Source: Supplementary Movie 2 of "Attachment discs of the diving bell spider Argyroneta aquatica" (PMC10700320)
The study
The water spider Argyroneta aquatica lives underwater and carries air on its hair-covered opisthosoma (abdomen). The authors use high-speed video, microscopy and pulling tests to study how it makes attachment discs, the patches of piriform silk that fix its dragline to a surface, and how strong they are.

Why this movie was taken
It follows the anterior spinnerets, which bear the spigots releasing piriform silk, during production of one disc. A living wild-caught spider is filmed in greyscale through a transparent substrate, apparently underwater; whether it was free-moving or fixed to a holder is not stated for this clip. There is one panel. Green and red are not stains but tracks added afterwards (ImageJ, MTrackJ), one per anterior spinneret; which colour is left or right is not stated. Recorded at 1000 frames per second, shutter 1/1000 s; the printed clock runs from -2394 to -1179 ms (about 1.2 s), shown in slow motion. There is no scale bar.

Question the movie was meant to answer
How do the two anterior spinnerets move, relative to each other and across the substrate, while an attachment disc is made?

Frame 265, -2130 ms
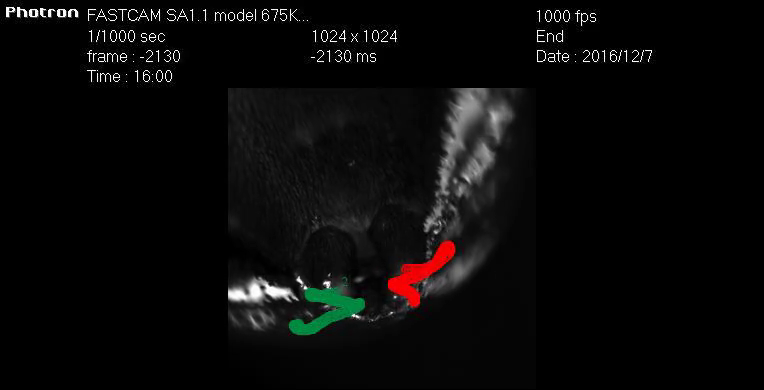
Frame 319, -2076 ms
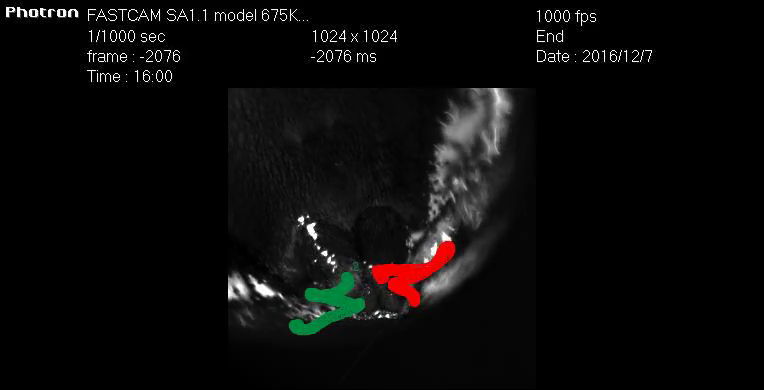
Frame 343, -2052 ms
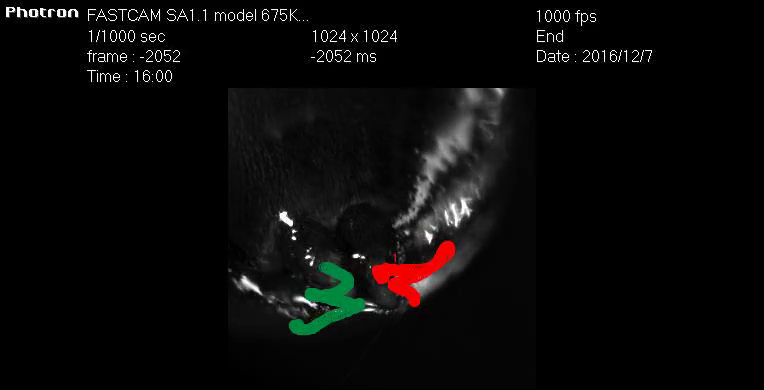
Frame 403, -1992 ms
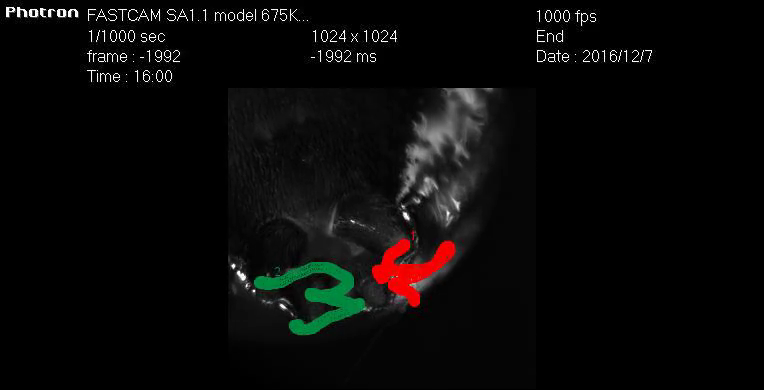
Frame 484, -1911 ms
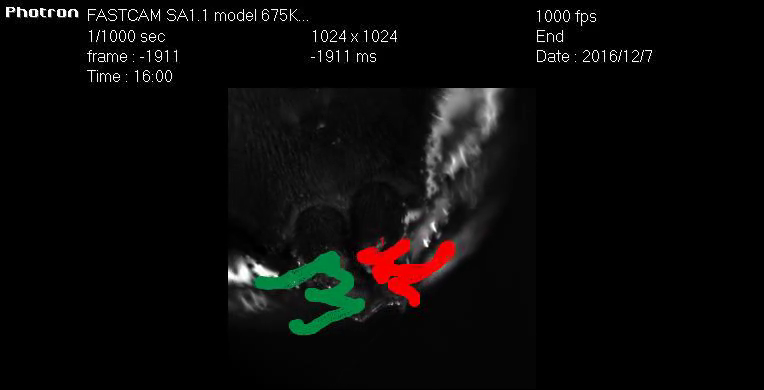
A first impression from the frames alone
Straight, angular lines appear during wide openings, as if the air film hangs on tensioned strands. Seen: at frames 209-244 a bundle of nearly straight bright lines runs rearward from the outswung red spinneret. At frames 517-556 straight segments meet at sharp corners and join paired lines near the rear tip. They go or change when the spinnerets close. Inference: a free air-water surface should round off, so straight edges and corners suggest pinning on hairs, silk or the substrate. Newly drawn piriform fibres could support a tent-like air film. Folds seen edge-on and pinning on hairs alone are real alternatives.

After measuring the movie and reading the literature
Air film stretches between a water spider's spinnerets
When the water spider parts its spinnerets under water, the edge of its trapped air is stretched between them like fabric between tent poles, and the bright lines seen there are most likely reflections from that edge, not silk threads tied to the glass.

A test without silk release, and interference or polarised imaging, would settle this; neither can be run here. What follows rests on two movies, and the mechanism is inferred.

The water spider spins its attachment discs inside an air layer, so the outline seen through the glass is an air-water boundary on hairy, moving spinnerets. The first reader noticed straight lines and corners when the spinnerets swing apart, and proposed that new piriform fibres support the film like tent lines.

The lines are real but less regular than stated. Of five tracked wide openings, two show clear straight lines, two show paired curved lines partly hidden by the overlay, and one shows none. In the four frames where the corner could be isolated, the lower edge is straight to 0.5-0.7 px over about 33 px.

Tethering to the glass is not supported. Within one opening the corner shifts 14 px right alongside the anterior spinneret, which shifts 12-13 px, and the rear tip moves later. Each end is still for part of the time, and the corner does not follow the spinneret's return at 553-559, so brief pinning is not ruled out. A similar doubled edge opens between rear lobes at frames 52-94, before the stroke tracks start, as a smooth arc; silk could already have been out, so this counts weakly.

Supplementary Movie 1, free of overlays, shows such lines in 8 of 8 wide phases and frames without them in 5 of 5 full closures. They also persist late in that movie with the anterior spinnerets not wide apart, so they follow the gap between rear lobes. They flare into curved bands that merge with the lobes. In the one sequence tracked, a line end moved 63 px with its lobe (correlation 0.998) and the line's length varied between 51 and 92 px, while silk on the glass stayed within half a pixel in 1361-1461.

The best explanation is reflections along a water surface slung between moving hydrophobic supports, about 82%. Posterior spinnerets as supports, and pinning by hairs, are inferred. A surface held between supports need not round off, so straightness does not require fibres. A sub-pixel thread carried within the edge remains possible.

The paper already reports that spinneret movement shifts the interface, that air is kept between the spinnerets, and that surface tension acts on an 'air funnel' there; Fig. 2b labels the boundary. Air pinned on abdominal hairs is published. Only the description of the outline is left as new.

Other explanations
1. Piriform fibres tether the film to the glass: about 3%. For: straight threads and dragline in finished discs (Figs 5, 6); each end briefly still in 517-556. Against: the corner and rear tip both move within one opening; Movie 1 line end travels with its lobe past stationary silk. The pre-track edge counts only weakly against, since silk could already be out.
2. A thread carried between moving spigots, lying in the edge: about 8%. For: sharp corner and straight edge at 529-538; a weak horizontal line, about 10 grey levels, inside the film at 517-535. Against: reversible length change and flared ends. Not excluded: a sub-pixel thread inside a bright edge would be invisible.
3. Interface briefly pinned on the glass without silk: about 3%. For: stalls at each end. Against: the corner's stall at 544-550 coincides with the spinneret's own stall.
4. Cuticle folds or hair rows alone: about 3%. Beaded glints on lobes are probably hair rows, but the lines also cross gaps between lobes.
5. Overlay or compression artefact: under 1%; seen in overlay-free Movie 1.

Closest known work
Nearest: PMC10700320 (opened), same movies; reports the air funnel between spinnerets and the role of surface tension. Left as new: only the description of the outline as straight or arched segments running between lobes. PMC3884080 (opened, passages): air-water surface on the Argyroneta abdomen spans contact points on hydrophobic hairs, by Laplace's law; same physics, static abdomen. PMC8545753 (opened, passages): model of a beetle-pad bubble pinned to the pad edge, meniscus shape changing with gap; different animal. PMC3667359 (opened, passages): hydrophilic silk-hydrogel wall of the diving bell; silk holds air there, but not in a disc. PMC8874901 (abstract only): artificial air capillary bridges under water.

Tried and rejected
Automatic corner tracing failed in 15 of 19 frames of 505-559 (flank glare and red overlay picked up); only 529-538 used. Ridge straightness in Movie 1 was mixed (rms 0.5-3 px, bending either way) and gives no support for curved edges. Substrate registration failed at 1301-1321 (r 0.09) and was weak at 1341 (r 0.21), so stability is claimed only for 1361-1461. First node and lobe templates overlapped, so repeated with separate boxes. Opening counts are by eye from frames 18 (main) or 28 (Movie 1) apart, not blind.

